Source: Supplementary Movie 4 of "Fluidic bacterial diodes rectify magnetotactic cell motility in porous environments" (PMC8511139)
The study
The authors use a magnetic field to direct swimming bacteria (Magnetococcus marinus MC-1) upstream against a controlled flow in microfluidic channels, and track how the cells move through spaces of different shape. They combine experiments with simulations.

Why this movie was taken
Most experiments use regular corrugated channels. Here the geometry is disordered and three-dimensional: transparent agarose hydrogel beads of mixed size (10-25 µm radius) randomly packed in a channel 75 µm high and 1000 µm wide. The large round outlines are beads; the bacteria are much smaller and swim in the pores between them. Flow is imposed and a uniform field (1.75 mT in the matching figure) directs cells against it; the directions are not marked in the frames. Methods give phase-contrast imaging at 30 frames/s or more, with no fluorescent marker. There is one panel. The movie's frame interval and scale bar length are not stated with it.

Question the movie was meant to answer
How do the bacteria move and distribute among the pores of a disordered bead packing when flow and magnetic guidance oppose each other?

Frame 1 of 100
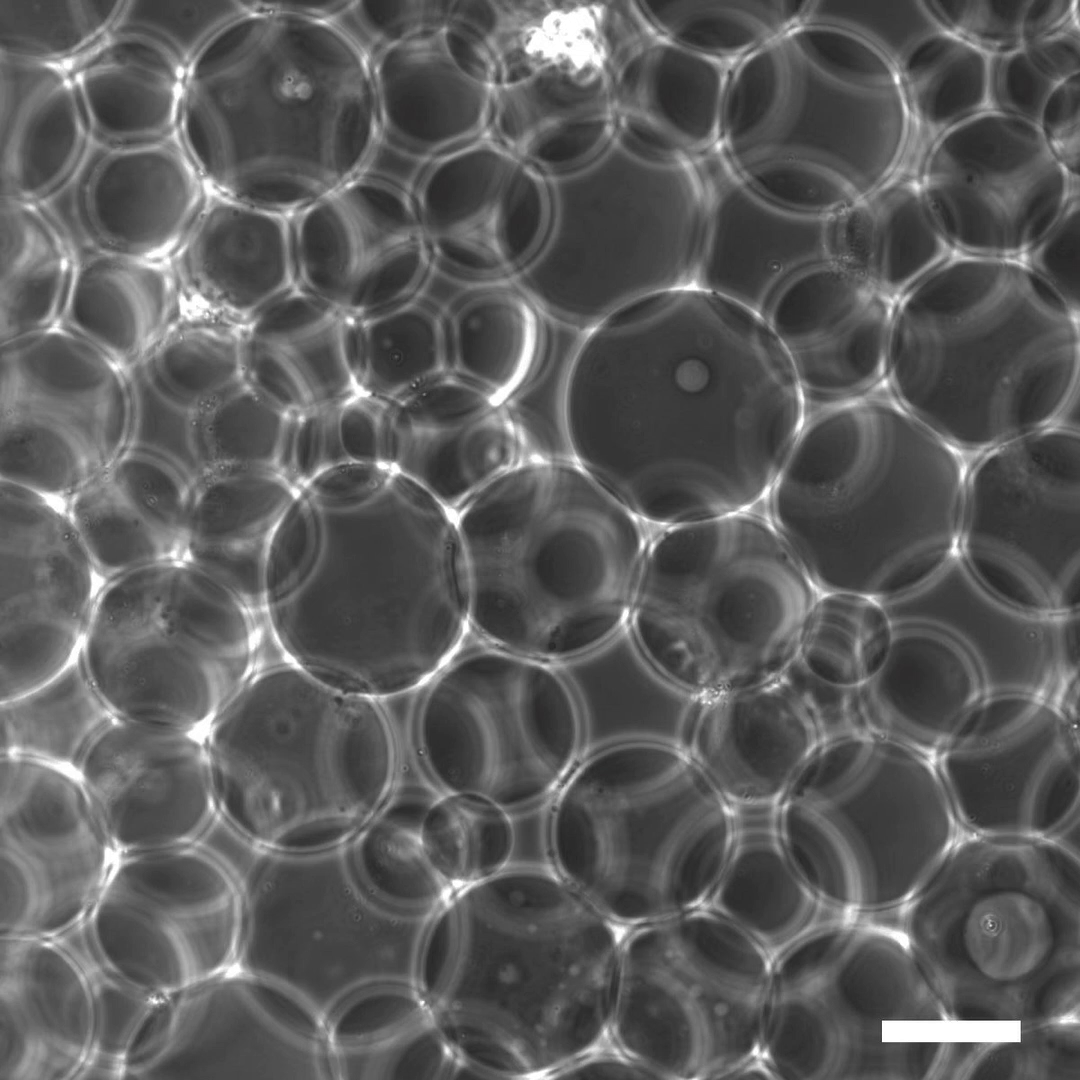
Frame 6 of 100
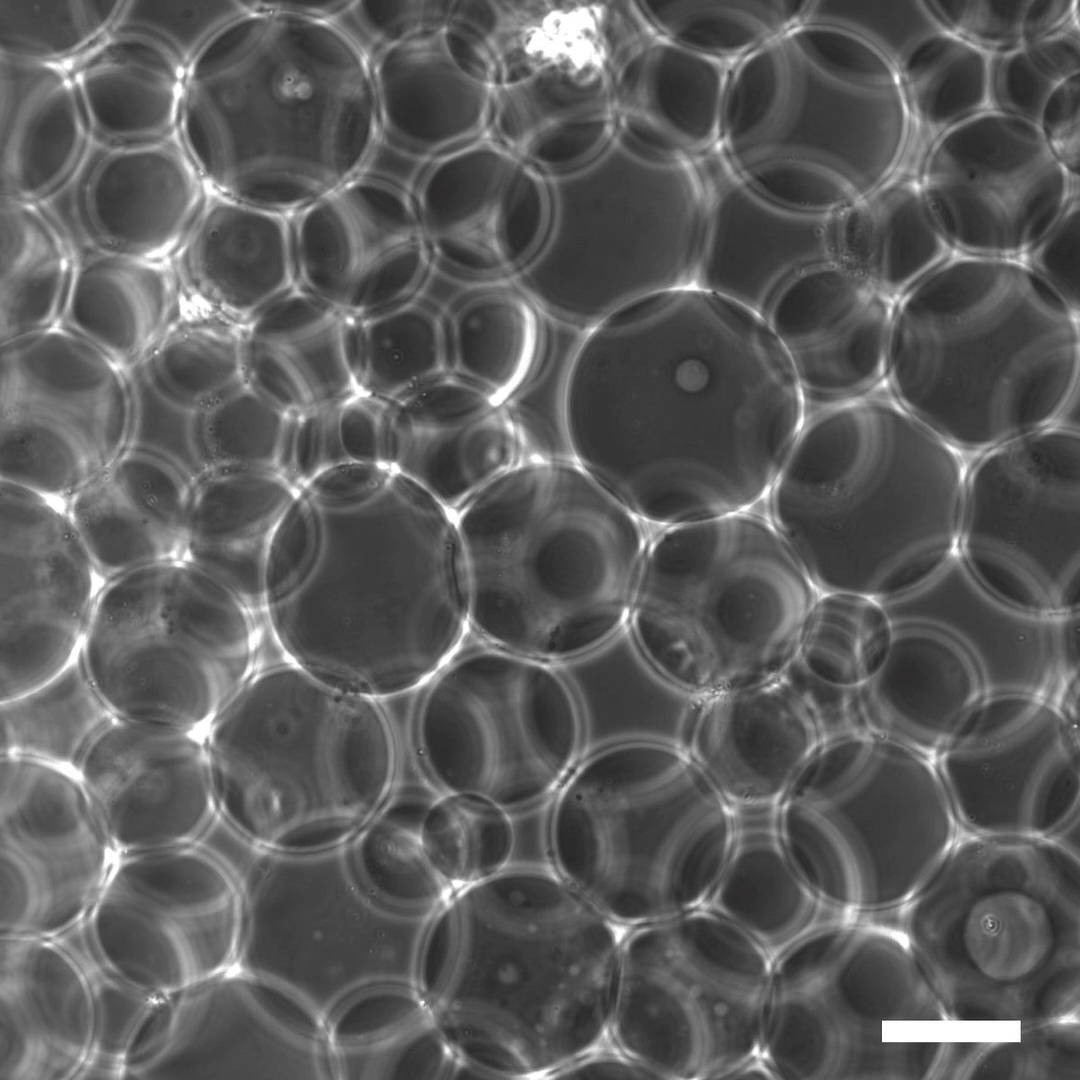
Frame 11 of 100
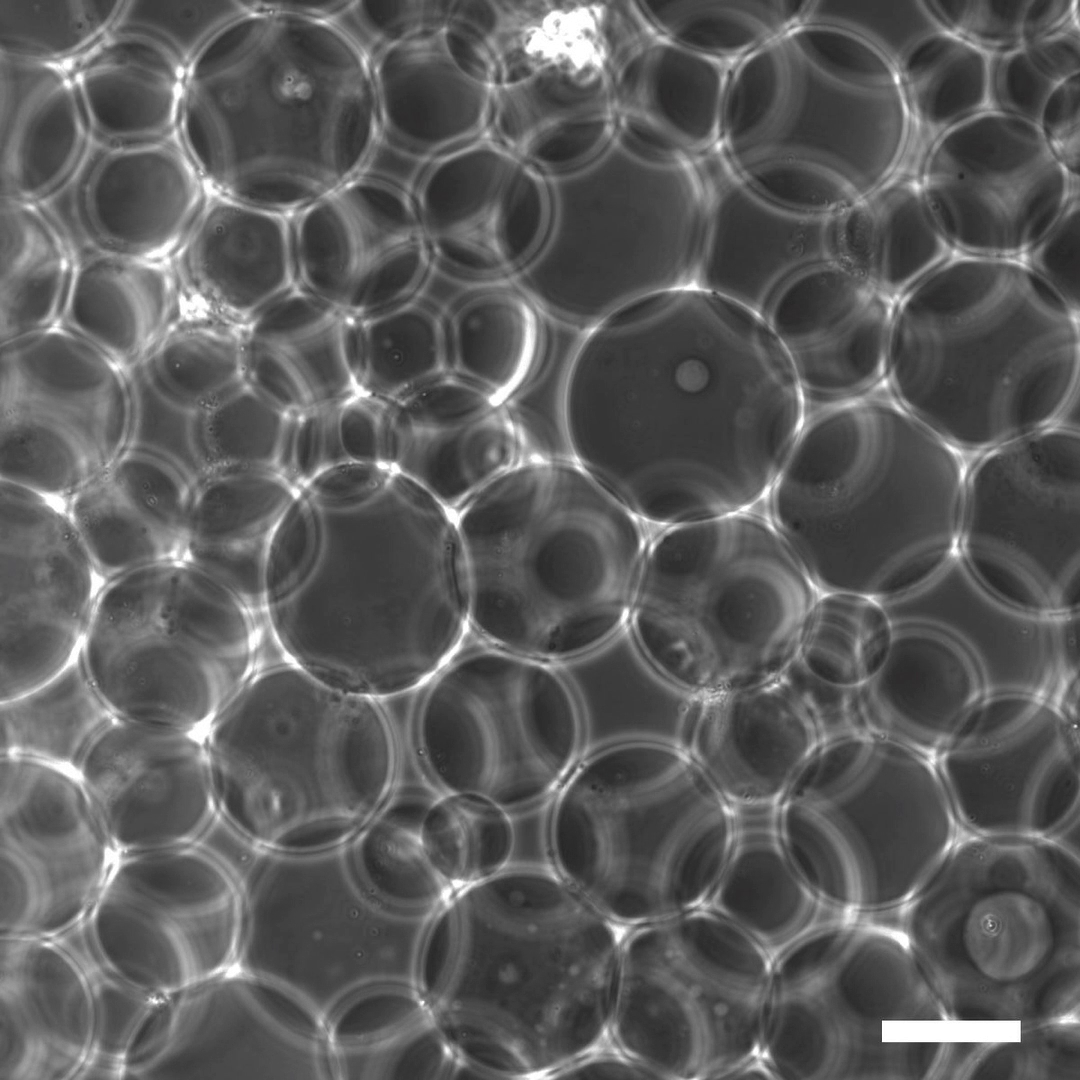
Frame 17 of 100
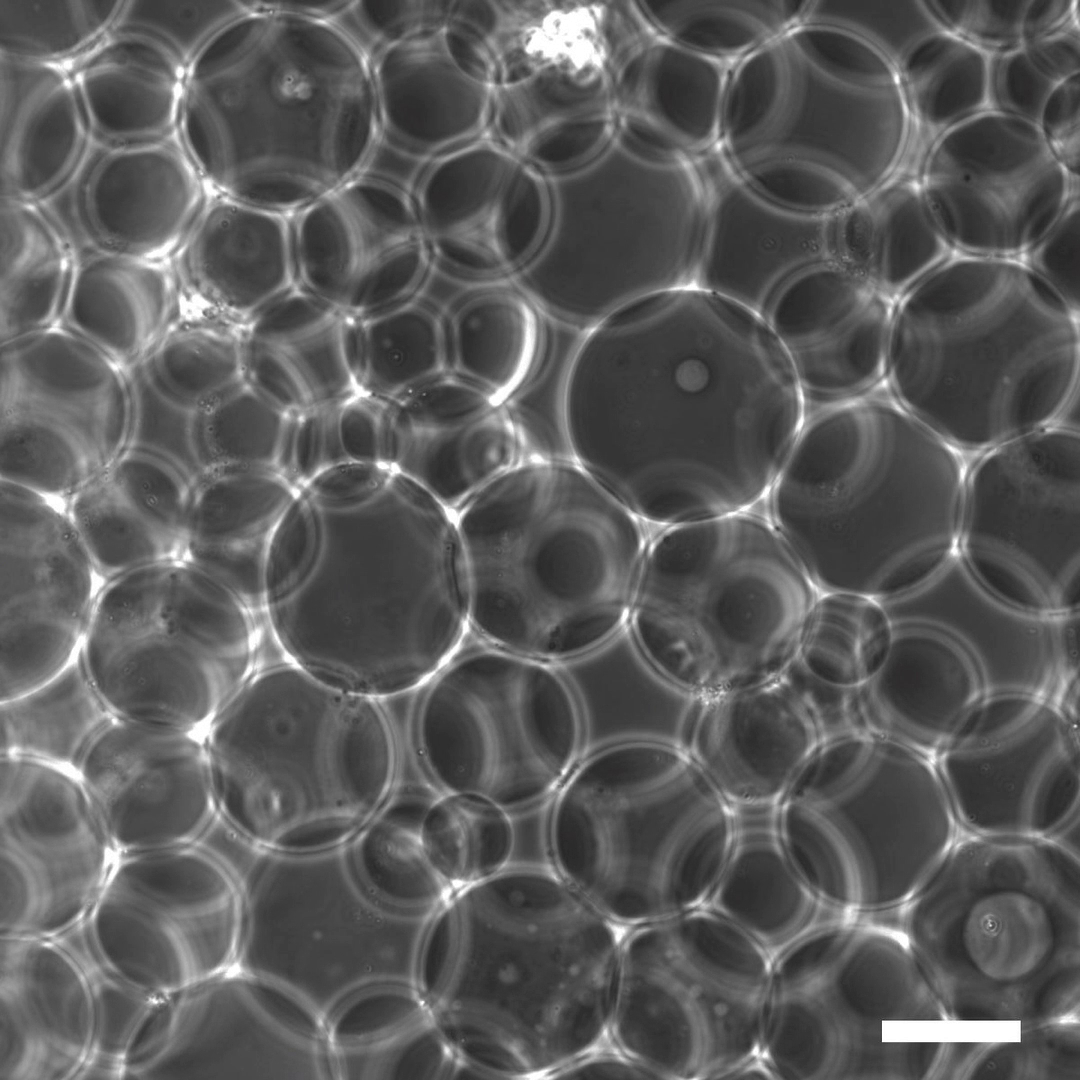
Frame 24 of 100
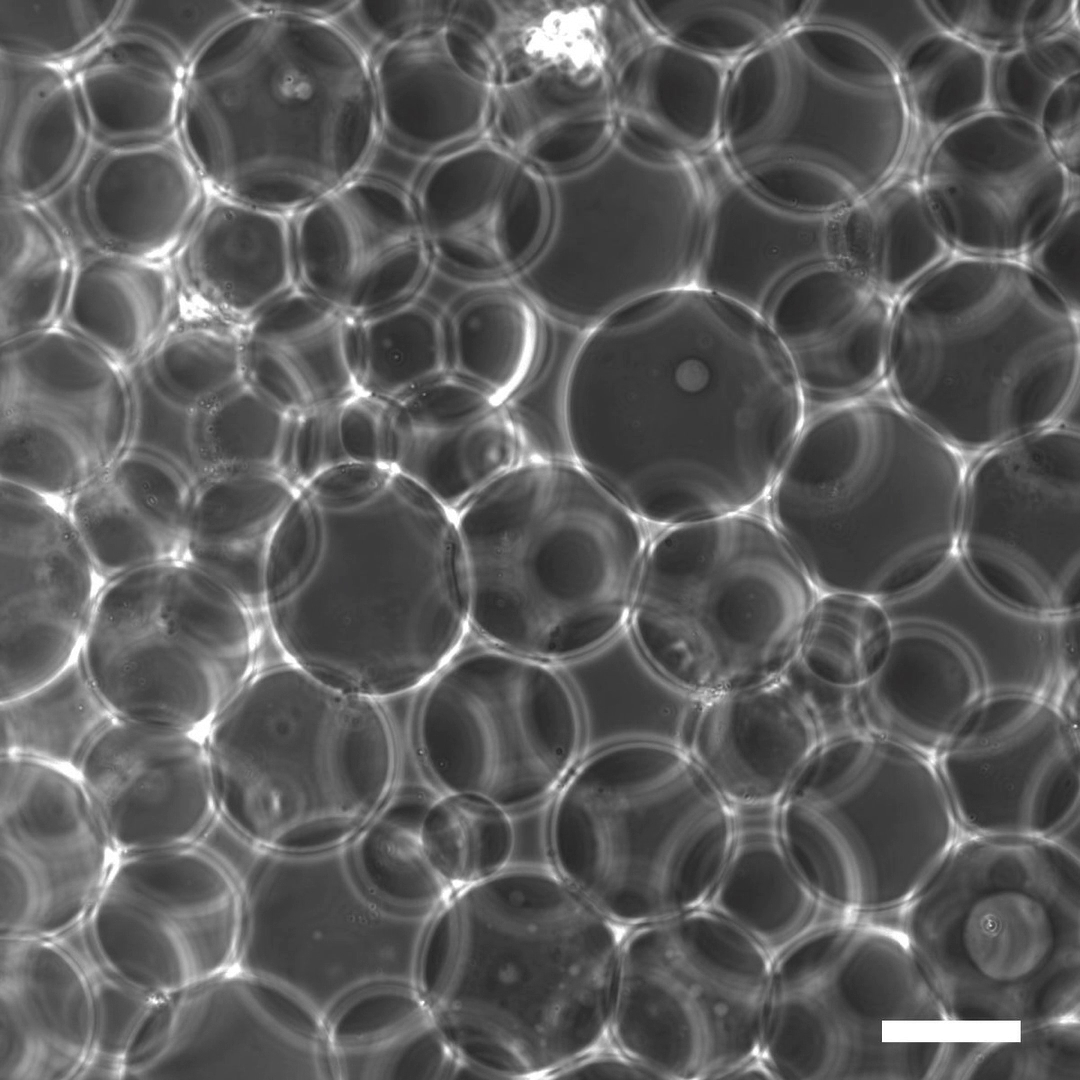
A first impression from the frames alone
MC-1 cells are retained in local traps while still swimming, and the pore space between traps stays almost empty. Moving cells concentrate in pockets that hold about nine-tenths of the visible motion in about a twentieth of the field. The wide pore keeps three to eight cells throughout, and no pocket visibly clogs. Retention without adhesion is an unusual mode of hold-up in a porous medium. A local balance of upstream thrust, flow, shear rotation and magnetic realignment is inferred, because the flow and field directions are not marked. The related regular-channel movies show looping, so the new part is that it survives three-dimensional disorder and occurs in many pores at once.

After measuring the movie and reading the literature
Swimming bacteria held in scattered pores, already reported
Magnet-guided bacteria steered against a flow through packed gel beads stay concentrated, still moving, in about 35 small pockets, most of them in the same place in both halves of the movie, and the paper that published the movie already reports this as its own result.

What holds these bacteria in the packing cannot be tested with the files supplied: there is no flow sweep, no flow-off movie, no non-motile control and no flow map of the beads. What can be tested is whether they are held, and they are.

Motion falls in 35 small pockets that hold 83% of visible fluctuation in 6.6% of the field. Of 36 pockets found in the first half of the movie, 28 recur in the second, against about one expected from shifted maps; eight do not meet the criterion and two nearly vanish. In the second half, 151 of 163 tracks that start in a first-half pocket end in one, while 12 leave and 6 enter. The tracker misses fast cells, so leaving may be undercounted, and individual stays are mostly short tracks: 48 last 30 frames or more, five last 60. None of those 48 is near-immobile, though two move little, so adhesion is unlikely as the main cause. There is no drift and static debris is quiet. Two of the first reader's numbers are high: four-fifths rather than nine-tenths of the motion, and 14-17% of detections lie between pockets at moderate thresholds, so that space is sparse, not almost empty.

In regular channels the same detector sees cells pass at weak flow (Movie 1), stay at throats at intermediate flow (Movie 2), and mostly reverse at strong flow with lobes persisting (Movie 3); Movie 5 shows one cell held in one bead pore. Extending that balance of swimming, flow and magnetic alignment to the packing is inference. Against a simple vortex, turning has no consistent sense, 105 tracks against 93, although some looping exceeds shuffled tracks, 27 against about 12. A strong field alone holds magnetotactic bacteria in corners without flow (PMC12045620), and the source's supplement lists steric trapping under tilted fields. Corner-holding therefore stays open.

The paper already reports the observation and the proposed mechanism. It says only specific pores become trapping sites, citing this movie, notes the paths are more erratic than in one dimension, and admits other effects cannot be ruled out. Fig. 4a appears to show the same packing with four marked pores. It leaves out an estimated 38% of the motion to the left and marks only four sites, but this adds a count, not a finding. The first reader's "new part", survival in three-dimensional disorder, is the stated subject of that section.

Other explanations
1. Steric corner trapping by the strong field, needing no flow (about 33%). For: PMC12045620 saw magnetotactic bacteria held in a corner at 0.5 mT without flow, released on lowering the field, and the field here is 1.75 mT; the supplement lists steric trapping when field and flow are tilted; no handedness. Against: the paper says cells invade the whole medium in a quiescent environment, but does not say there whether the field was on. Not separable with these files.
2. Adhesion or clogging (below 5% as main cause). Against: 0 of 48 long tracks are near-immobile (below 1.5 px) and pockets do not progressively fill. For: 2 of 48 move little (1.5-3 px), including one at (409,386) for 100 frames, which could be tethered.
3. Passive particles in slow zones (about 3%). No passive control exists in the packing, so this rests on the upstream motion in Movie 1.
4. Imaging artefact (below 2%). Against: no drift, quiet debris, recurrence far above shifted maps.

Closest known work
- PMC8511139 (opened; source, nearest): same organism, movie and claim. All that is left as new is a count of pockets over the whole field and the lack of a consistent rotation sense, which refines its own word "erratic".
- PMC12045620 (opened, passages): nearest independent result. Magnetotactic bacteria held in corners of sediment-like obstacles at strong field; differs in no flow and microfluidic pillars.
- PMC12440351 (opened, passages): multicellular magnetotactic bacteria trapped against pore walls at high field; an artificial network, no imposed flow in the passages read.
- PMC6502825 (abstract only): E. coli hopping and trapping in 3D porous media without magnetic guidance.
- "Self-transport of swimming bacteria is impaired by porous microstructure" (same group, 2023): seen only as a reference; my search did not find it.

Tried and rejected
- Drift, brightness, keyframe, debris and shifted-map tests: artefact rejected.
- Rotation sense as a sign of vortices: no consistent sense in any of the ten most-tracked pockets.
- Skew along x (-0.22 +/- 0.08; y 0.09 +/- 0.10): does not separate corner from hydrodynamic trapping.
- Direction of long tracks: 10 of 22 rightward, no upstream bias.
- In/out tallies in a check used a mask from the same frames and are circular; replaced by the held-out tally in a check.
- My first draft said most of the left-third motion lies outside Fig. 4a. Corrected: 38% lies left of its estimated edge.
- Physical speed and residence time: not determinable.
- Total cell number: dense pockets overlap and ring, so none is given.

